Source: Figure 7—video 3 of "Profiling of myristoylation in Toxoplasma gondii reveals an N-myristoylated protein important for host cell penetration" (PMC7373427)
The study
The authors catalogue myristoylated proteins (proteins carrying an N-terminal fatty acid) in the parasite Toxoplasma gondii, and test what one of them, the microneme protein MIC7, does, using parasites in which the gene can be deleted with rapamycin.

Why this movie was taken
It is one of four live recordings comparing parasite lines meeting host cells. Here the tachyzoite is from the Myc-cWT line treated with rapamycin: the floxed HA-tagged MIC7 is removed, while a second, wild-type MIC7 copy (Myc- and Ty1-tagged, at the Uprt locus) remains. The other recordings show untreated parasites, parasites without MIC7, and parasites with a G2K/G3A mutant copy. The host is a human U2OS cell expressing GFP-GPI, which marks its plasma membrane; the parasite carries no fluorescent marker. Left: bright field. Right: GFP-GPI, shown in grey. Spinning-disk microscopy; printed clock in min:s, 00:00 to 02:03. Scale bar 5 µm.

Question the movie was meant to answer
How does this tachyzoite behave at the host cell, does the host plasma membrane change around it, and over what time?

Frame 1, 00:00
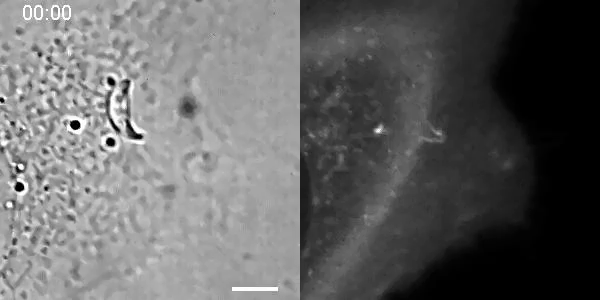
A Toxoplasma tachyzoite is in contact with a U2OS cell, at the border between the granular, organelle-rich cell body and the thin, smooth lamella. From other work, a tachyzoite glides and invades using its own actin-myosin motor. Micronemes at its apical end release adhesins, then rhoptry proteins help build a ring-shaped moving junction through which the parasite pulls itself, usually within tens of seconds. The host plasma membrane folds inward to become the vacuole membrane. GPI-anchored proteins can pass the junction, so GFP-GPI can follow that fold, and it also reports ruffles or protrusions. This parasite keeps one wild-type MIC7 copy, so it tests whether restored MIC7 supports normal behaviour at the host, for comparison with parasites lacking MIC7 or carrying the G2K/G3A copy.

At 00:00 the parasite is a curved crescent about 6 to 7 µm long, with no evident constriction that would mark a junction. Host membrane is already engaged at one pole only: two GFP-GPI lines converge around the tip lying toward the lamella, and the rest of the body has no clear outline. This could be an early invagination or a raised fold gripping the tip. One frame cannot show which pole is apical, or whether entry has begun.

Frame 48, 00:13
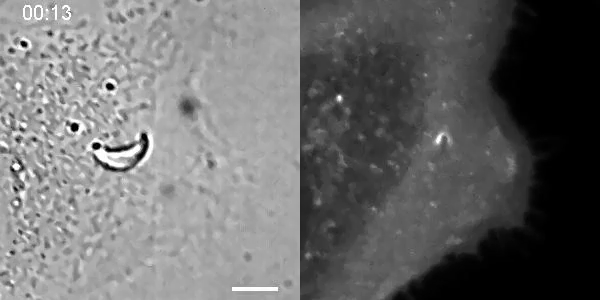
The tachyzoite swings round a nearly fixed tip while host membrane follows its outline, which suggests it is at least partly wrapped rather than gliding freely. In about 6 s the far pole sweeps roughly 7 µm towards the cell body and the crescent bends tightly. It then nearly holds position, while the lamella-side tip moves only about 1 µm throughout. Parasite actin-myosin force and body flexing probably drive this swing.

GFP-GPI already lines both flanks by 00:02 and outlines parts of both ends by 00:06, so "one pole only" at 00:00 probably reflected the optical plane. GFP-GPI brightens at the anchored tip from 00:06, ending as a tight hairpin at 00:13. That could be membrane pinching around the rear (in other recordings, a twisting parasite helps seal its vacuole), or a fold or protrusion held at the apical end. The flank lines fade as focus shifts towards the lamella's filopodia-bearing edge, so their loss need not mean release. No clear constriction appears, so completed entry remains unproven.

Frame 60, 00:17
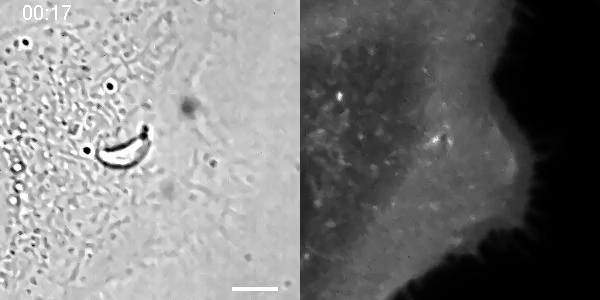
The tachyzoite has stopped swinging and appears to begin pushing its lamella-side tip forward through a narrow point in the host surface. Between 00:13 and 00:17 the far pole barely shifts, but the tip advances by about 0.7 µm; smooth at 00:13, it ends by 00:17 in a small dark bead set off from the body by a thin neck. Over the same seconds the GFP-GPI hairpin loses most of its bright apex. It leaves two spots about 1.5 µm apart flanking the tip, the one nearer the cell body smeared outward, and a weaker spot just ahead.

Two spots around a dark gap would fit a collar of membrane cut in cross-section. Forward movement of the tip favours an apical end starting to enter, with an early junction at the neck, over a rear end being sealed in; in other work a constricted body marks the junction (PMC5101828). A small focus shift could also split the hairpin and sharpen the bead, so entry is not yet proven.

The dark dot touching the other pole moves about 1 µm away into the cell body; it already stood apart from the parasite at 00:00, so it is a host granule rather than part of the parasite.

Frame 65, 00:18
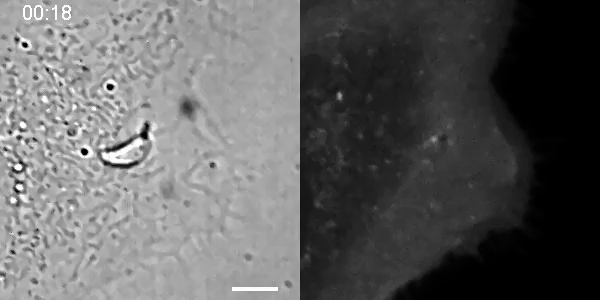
The tachyzoite edges further through the narrow neck at its lamella-side tip. Within about a second the small dark bead becomes a short stalk, 1 to 1.5 µm long; its end gains about 0.4 µm and the far pole follows by a few tenths of a micrometre, while the neck stays in place and the crescent body keeps its bend. Forward drive is therefore slow but present, as expected if a parasite end is being drawn past a fixed constriction. A small tilt or focus change could also sharpen the stalk, and a thin neck of host membrane around the tip could look similar.

GFP-GPI dims across the whole cell, lamella included, so this is a change in signal or exposure rather than membrane loss at the parasite. Against that dimmer background, the spot nearer the cell body and the dark gap beside it persist, while the lamella-side spot has nearly gone. The collar suggested earlier is thus less symmetrical, more like membrane gathered on one side of the tip. A vacuole outline is not yet visible.

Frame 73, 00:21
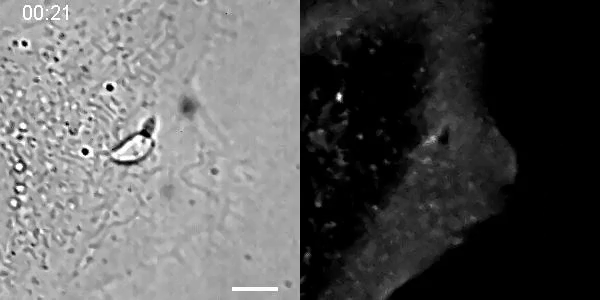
The tachyzoite is now more clearly entering, pushing its lamella-side tip through a tight constriction. Between 00:18 and 00:21 the stalk widens into a dark bulb about 2 µm long beyond a narrow waist. The waist stays almost fixed while the far pole advances steadily towards it by a little over 1 µm and the bright crescent outside shortens. Forward passage through a stationary ring fits a moving junction anchored to the host, with the parasite's actin-myosin motor drawing the body through; in other work most tachyzoites enter through such a static junction (PMC4316648). The bulb probably loses its bright-field brightness because host cytoplasm surrounds it.

GFP-GPI shows a sharper, larger dark gap near the waist and bulb base, with a persistent streak on its cell-body side. This could be the parasite displacing host membrane, but a continuous vacuole outline is not visible, and a focus shift darkens the cell body.

The lamella-side tip is therefore probably apical, and a rear end being sealed there is unlikely.

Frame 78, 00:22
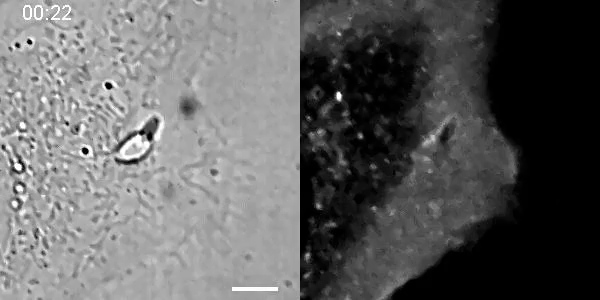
The tachyzoite keeps pushing through the constriction, and host membrane now shows part of the fold forming around its leading end. In about 1 s the bulb beyond the waist lengthens from nearly 2 to about 2.5 µm and broadens, while the waist barely moves and the far pole follows by roughly half a micrometre. This further supports a host-anchored junction with the parasite's motor pulling the body through.

The GFP-GPI gap lengthens and lines up with the bulb's axis. The streak on its cell-body side grows by about 1 µm into a thin line along the bulb's flank, bending over the tip. This probably marks plasma membrane pushed inward as the nascent vacuole, strengthening the entry reading. The opposite flank remains faint, so a complete outline is still not shown.

GFP-GPI also brightens across the whole cell as focus or exposure changes, so the added brightness alone does not show membrane recruitment.

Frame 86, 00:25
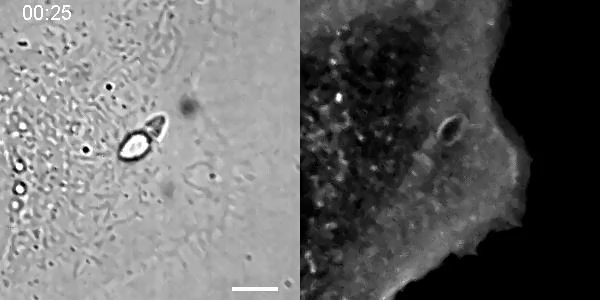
The tachyzoite continues to enter, and its leading end now sits in a nearly complete pocket of host plasma membrane, the nascent vacuole. At 00:22 GFP-GPI lined mainly one flank. By 00:23 it curves round the tip and part of the other side, and by 00:25 it forms an almost closed oval about 3 to 4 µm long around a dark interior. The missing flank was therefore probably just outside the optical plane, since focus also moves towards the lamella edge here.

The bulb broadens more than it lengthens, while the waist stays nearly fixed and the rear pole advances about 0.6 µm. This fits the thicker mid-body squeezing through a host-anchored junction, pulled by the parasite's motor. The part still outside changes from a tapered crescent to a plump oval about 4 µm long, partly by shortening and perhaps by tilting upward.

A closed outline in one plane does not mean a sealed vacuole: more than half the parasite still appears to be outside.

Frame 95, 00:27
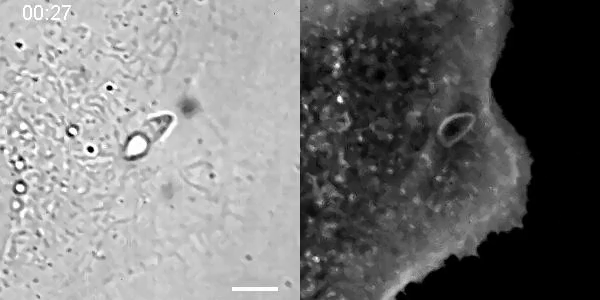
The tachyzoite is now about halfway in, and the nascent vacuole lengthens as the parasite moves through the junction. Between 00:25 and 00:27 the leading tip advances steadily by about 1 µm toward the lamella edge, the waist stays nearly fixed, and the rear pole follows by about 0.5 µm. The part inside reaches roughly 3.5 µm while the part outside shrinks to just under 4 µm. The tip gaining more than the rear probably reflects the parasite tilting flatter or stretching as it squeezes through.

GFP-GPI supports this: its rim becomes more continuous and lengthens from about 4 to 5 µm, almost entirely at the leading end, whose narrowing point matches the parasite's tip. Host membrane therefore appears to be drawn inward behind an anchored mouth, though focus also sharpens the rim. The rim's rear end reaches about 1 µm past the waist over the outer body, so a short membrane collar, or tilt projecting the two together, is possible. The vacuole is not yet sealed.

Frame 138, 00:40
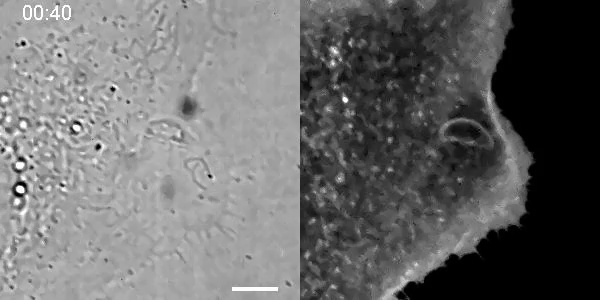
The tachyzoite has now finished pushing in, and host membrane encloses all of its visible body. The bright part still outside shrinks steadily, is a small remnant by 00:33–00:35, a trace at 00:38 and gone by 00:40. Passage took a little over 20 s from the first neck at 00:17, close to the averages of about 24 to 30 s measured for motor-competent tachyzoites (PMC4316648, PMC5101828), so a parasite with the restored MIC7 copy can enter at normal speed.

The vacuole lengthens from about 4.5 to 6 µm by 00:36, with its rear end staying within about 1 µm, consistent with the motor drawing the last of the body through an anchored junction. As it lengthens, it also bends and turns by roughly 50°, steadily from 00:27 to 00:40, until it points along the lamella margin, where GFP-GPI forms a sharper line. The turn is under way while the tip is still about 1 µm from that edge, before the gap nearly closes at 00:28–00:30. Deflection by the stiff edge may therefore explain only part of it; the parasite's own rotation, described in other entering tachyzoites (PMC4316648), probably contributes. The dim zone beside it may be lamella membrane lifted out of the optical plane.

At 00:40 the rim's rear is rounded with no obvious neck, which fits closure, but scission from the surface is unproven. Softer bright-field contrast fits enclosure, though focus also shifts.

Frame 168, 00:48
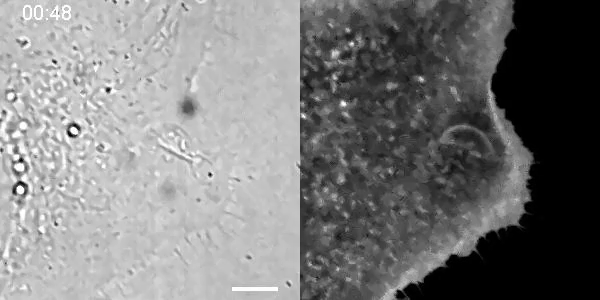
The enclosed tachyzoite makes little further progress but continues to settle and curve within its vacuole, so the fast, junction-driven phase of entry appears to be over. Between 00:40 and 00:48 the vacuole shifts by less than about 1 µm. Its edge-facing GFP-GPI flank persists as an increasingly curved arc, while the opposite flank fades and breaks up from about 00:42. The same side gains sharp parallel lines in bright field, so that membrane has more probably tilted or left the fluorescence plane than ruptured.

A slow bend or roll of the parasite could produce this tilt. In other recordings, twisting of the parasite helps seal the vacuole, but no full turn or neck scission is visible here.

Just beyond the leading end, a thin bright-field loop narrows and is largely lost by 00:48. It has no clear GFP-GPI counterpart, so it may be a relaxing surface fold or a structure leaving focus. The open-looking rim therefore neither shows escape nor settles whether the vacuole has separated from the surface.

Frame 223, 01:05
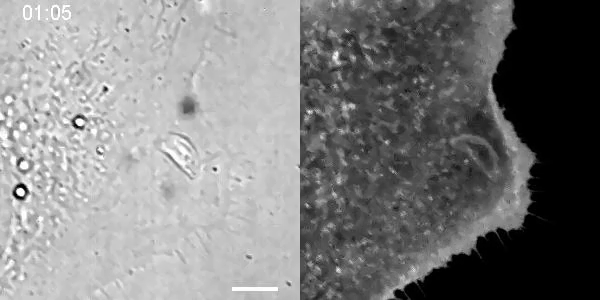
The tachyzoite stays enclosed and settles slowly as its vacuole narrows and reorients, with no renewed forward drive. GFP-GPI recovers the flank facing the cell body from about 00:51–00:53, which supports the earlier view that this membrane had left the optical plane rather than ruptured. By 01:05 two faint lines bound a slim crescent, and the bright-field body is a clearer crescent about 5 µm long, tilted roughly 15–20° further along the lamella edge. A slow roll or bend of the parasite probably causes this, though focus also sharpens it; no full turn is visible.

The vacuole's rear tapers to a point aimed at the cell body from 00:51 to 00:58, then becomes blunter by 01:01–01:05 while shifting about 1 µm toward the edge. The taper could be a remnant of the entry neck, released as the vacuole seals, but a small tilt would look similar. The lines also dim, so scission remains unproven.

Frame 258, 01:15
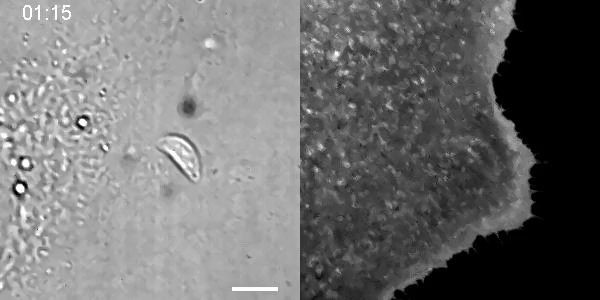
The enclosed tachyzoite is now essentially at rest, with no sign of renewed motor-driven movement or of leaving the host. From 01:05 to 01:12 its crescent keeps the same place, bend and tilt along the lamella margin, and the two faint GFP-GPI lines around it persist. The slow reorientation described earlier has therefore largely stopped, as expected if the parasite's motor is no longer pulling against a junction.

By 01:15 the GFP-GPI rim has almost vanished, leaving only faint traces. In the same few seconds the filopodia and surface wrinkles fade and the parasite gains a crisp, smooth outline about 6 µm long. A focus change explains all of these better than sudden loss of vacuole membrane or GPI-anchored protein.

The crescent shows no constriction or trailing neck, which is compatible with completed entry. With the rim out of plane, though, separation of the vacuole from the surface cannot be judged.

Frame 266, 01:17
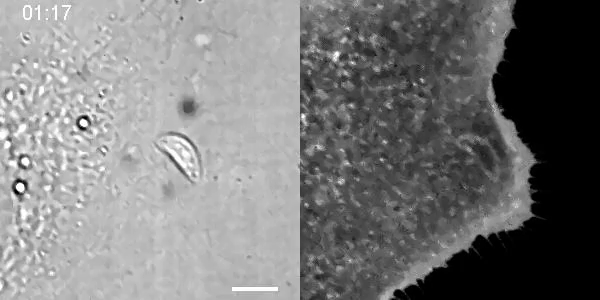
The enclosed tachyzoite remains at rest, and its vacuole membrane is still present around it. GFP-GPI regains two flanks by 01:17, arching together over the rear pole and running toward the leading tip around a dark interior about 5 µm long. This outline matches the bright-field crescent, which keeps its place, bend and length, so the membrane still fits closely around the parasite.

The rim's return within about 2 s, as the filopodia at the lamella edge also sharpen, supports the earlier view that it had left the optical plane. Newly recruited membrane would be a less likely explanation with the parasite motionless.

The rear arch shows no obvious neck or trailing tether, which fits a closed vacuole mouth. The leading end is fainter, though, and a connection to the surface above or below this plane would be missed, so scission is still unproven.

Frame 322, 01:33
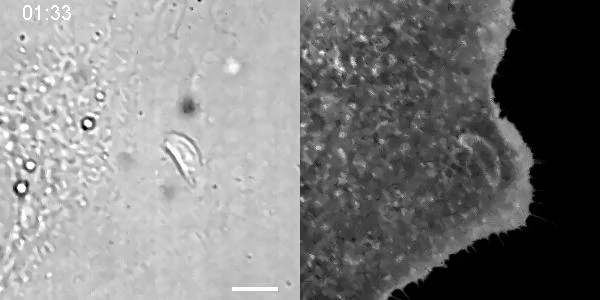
The tachyzoite turns slightly inside the host and lies in a vacuole whose membrane can now be followed almost all the way round, the clearest evidence yet that host plasma membrane encloses it. Parasite and vacuole rotate together by a little under 10° along the lamella margin between 01:17 and about 01:27, then hold to 01:33, shifting by only a few tenths of a micrometre. This slow turn in place, without forward progress, could come from the parasite or from movement of the host around it. The vacuole of the untreated parasite in this study also turns slowly after entry, so such turning is not special to this line.

GFP-GPI extends from the rear arch along the edge-facing flank and, by 01:25–01:27, rounds the leading tip that was faint at 01:17, outlining a crescent about 6 µm long. Its size and bend hardly change, so better alignment with the optical plane explains the gain better than new membrane, and the partial fading by 01:33 probably reflects the reverse.

The rear pole keeps the brighter GFP-GPI hook on its cell-body side that was already there at 01:17, while the flank beyond it stays weaker. As this pole entered last, the hook could be folded membrane left where the mouth closed, but a curved wall seen edge-on would look similar. No tether is visible, though scission remains unproven.

The bright-field rear pole looks about 1 µm less extended, but the GFP-GPI rear barely moves, which points to focus rather than withdrawal.

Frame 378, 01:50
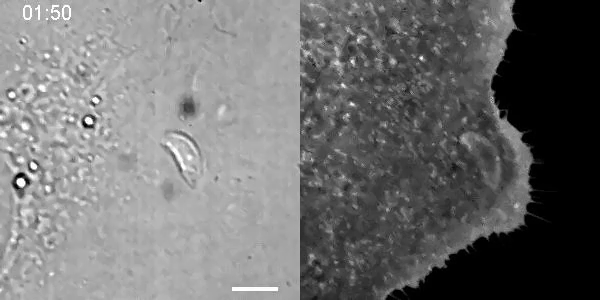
The enclosed tachyzoite is at rest, and its vacuole neither moves nor visibly swells over these 17 s, so the small turn that ended around 01:27 has stopped and there is no renewed motor-driven movement. The crescent keeps its bend, tilt and length of 6 to 7 µm, and GFP-GPI still follows its edge-facing flank throughout, so the vacuole wall remains closely fitted. In bright field, the outline around the leading tip becomes continuous again and a small bright granule, probably inside the parasite, becomes visible; focus explains this better than a shape change.

The GFP-GPI hook at the rear pole persists to about 01:47, then softens into a broader patch by 01:50. Membrane left at the closed mouth could be relaxing, but an oblique view of the curved wall would look similar, so scission is still unproven.

The host cell remains active, with small granules shifting in its body and GFP-GPI spots changing between frames, yet no ruffle or protrusion gathers around the vacuole.

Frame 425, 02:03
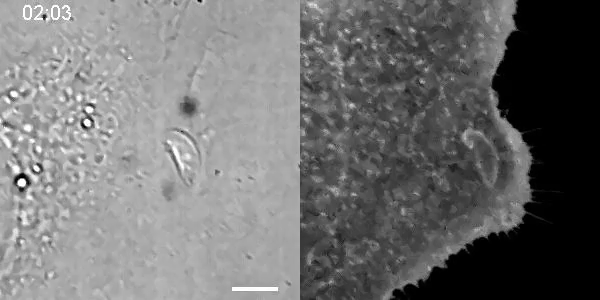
The tachyzoite ends the recording in a close-fitting vacuole that again turns slowly, by roughly 5 to 8° along the lamella margin, with no forward progress, exit or swelling. From 01:50 to 02:03 its crescent keeps its bend and roughly 6 µm length and shifts by only about 0.3 µm, so the movement is a slow swing in place rather than renewed junction-driven entry. GFP-GPI follows the edge-facing flank throughout, and by 02:03 the cell-body flank is sharper too, giving an almost closed outline; better focus explains this more simply than new membrane.

The hook at the rear pole curls into a small, nearly closed loop about 1.5 µm across at 01:56–02:00, then reads as a crisp hook again at 02:03, so its softening at 01:50 was probably optical rather than membrane relaxing. A loop at the end that entered last fits folded membrane or a short neck left where the mouth closed, but the curved wall cut at a slightly different height could look similar, and scission is never directly shown.

The host stays active: one granule in the cell body moves about 1 µm to sit beside another by 01:52, yet no ruffle forms around the vacuole. Restored MIC7 was therefore compatible with fast entry and stable enclosure in this one parasite; its requirement must be judged from the other lines.

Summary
A Toxoplasma tachyzoite enters a host cell with its own actin-myosin motor. From other work, it pulls itself through a moving junction while host plasma membrane folds inward as the vacuole. Here the tachyzoite began in contact with the U2OS cell, with GFP-GPI-labelled membrane engaged at its lamella-side tip (00:00). It swung its body round that nearly fixed tip (to 00:13), then began to push it forward, with a neck visible by 00:17. By 00:21 a bulb extended beyond a narrow waist, and the body passed through while the waist stayed almost still, as expected of a host-anchored junction. GFP-GPI surrounded the leading end by 00:25, and the outside part was a trace at 00:38 and gone by 00:40, a little over 20 s after the first neck. As it entered, the vacuole turned steadily by about 50° to point along the lamella margin. The parasite kept reorienting until about 01:05, rested, then turned slowly in place by a little under 10° at 01:17–01:27 and 5 to 8° at 01:50–02:03, closely wrapped throughout. Gaps in the rim mostly followed focus, and vacuole scission was never resolved.

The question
The movie answers this partly: clearly for behaviour and timing, less so for the membrane. The tachyzoite pivots, engages and invades in a little over 20 s (00:17 to 00:38–00:40), close to published averages of about 24 to 30 s (PMC4316648, PMC5101828), then stays inside. Host membrane changes locally, from folds at the tip and flanks (00:00–00:17) to a pocket growing round the entering body (00:22–00:40), without an obvious large ruffle. The rim still outlines it at 01:17–01:33 and 02:03. The junction is inferred from the waist, and sealing is not shown. In the recording without MIC7, a bright tip and membrane lines along the body also appear, but that parasite withdraws; the one with the mutant copy also leaves. A parasite with only the wild-type MIC7 copy can therefore invade at normal speed, but one event per line cannot show that MIC7 is required or give an invasion rate.

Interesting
1. The tachyzoite swung about 7 µm round an anchored tip, with GFP-GPI lining its flanks, before the neck appeared. A pivot before entry is common in other recordings and may position the apex (PMC4316648); restricted membrane folds around the apex of entering tachyzoites are also known (PMC5101828). Confidence is moderate for the anchoring, low for the mechanism. Label RON proteins and an apical marker, image in 3D, and compare MIC7-deficient parasites.

2. The vacuole turned roughly 50° between 00:27 and 00:40, and was already turning before its tip came close to the lamella edge. The parasite's own rotation probably contributes, and stiff edge cortex may then deflect it. The turn is clear; its cause is uncertain. Label host actin, soften the cortex locally, and compare entries far from the edge.

3. A GFP-GPI hook marked the rear pole, which entered last, from about 01:17. It looked like a small loop about 1.5 µm across at 01:56–02:00 and a crisp hook again at 02:03. It could be folded membrane or a short neck at the closure site, or a curved wall seen edge-on. Confidence is low. Fast 3D imaging, a membrane-impermeant surface dye or quencher, and correlative electron microscopy could distinguish these.

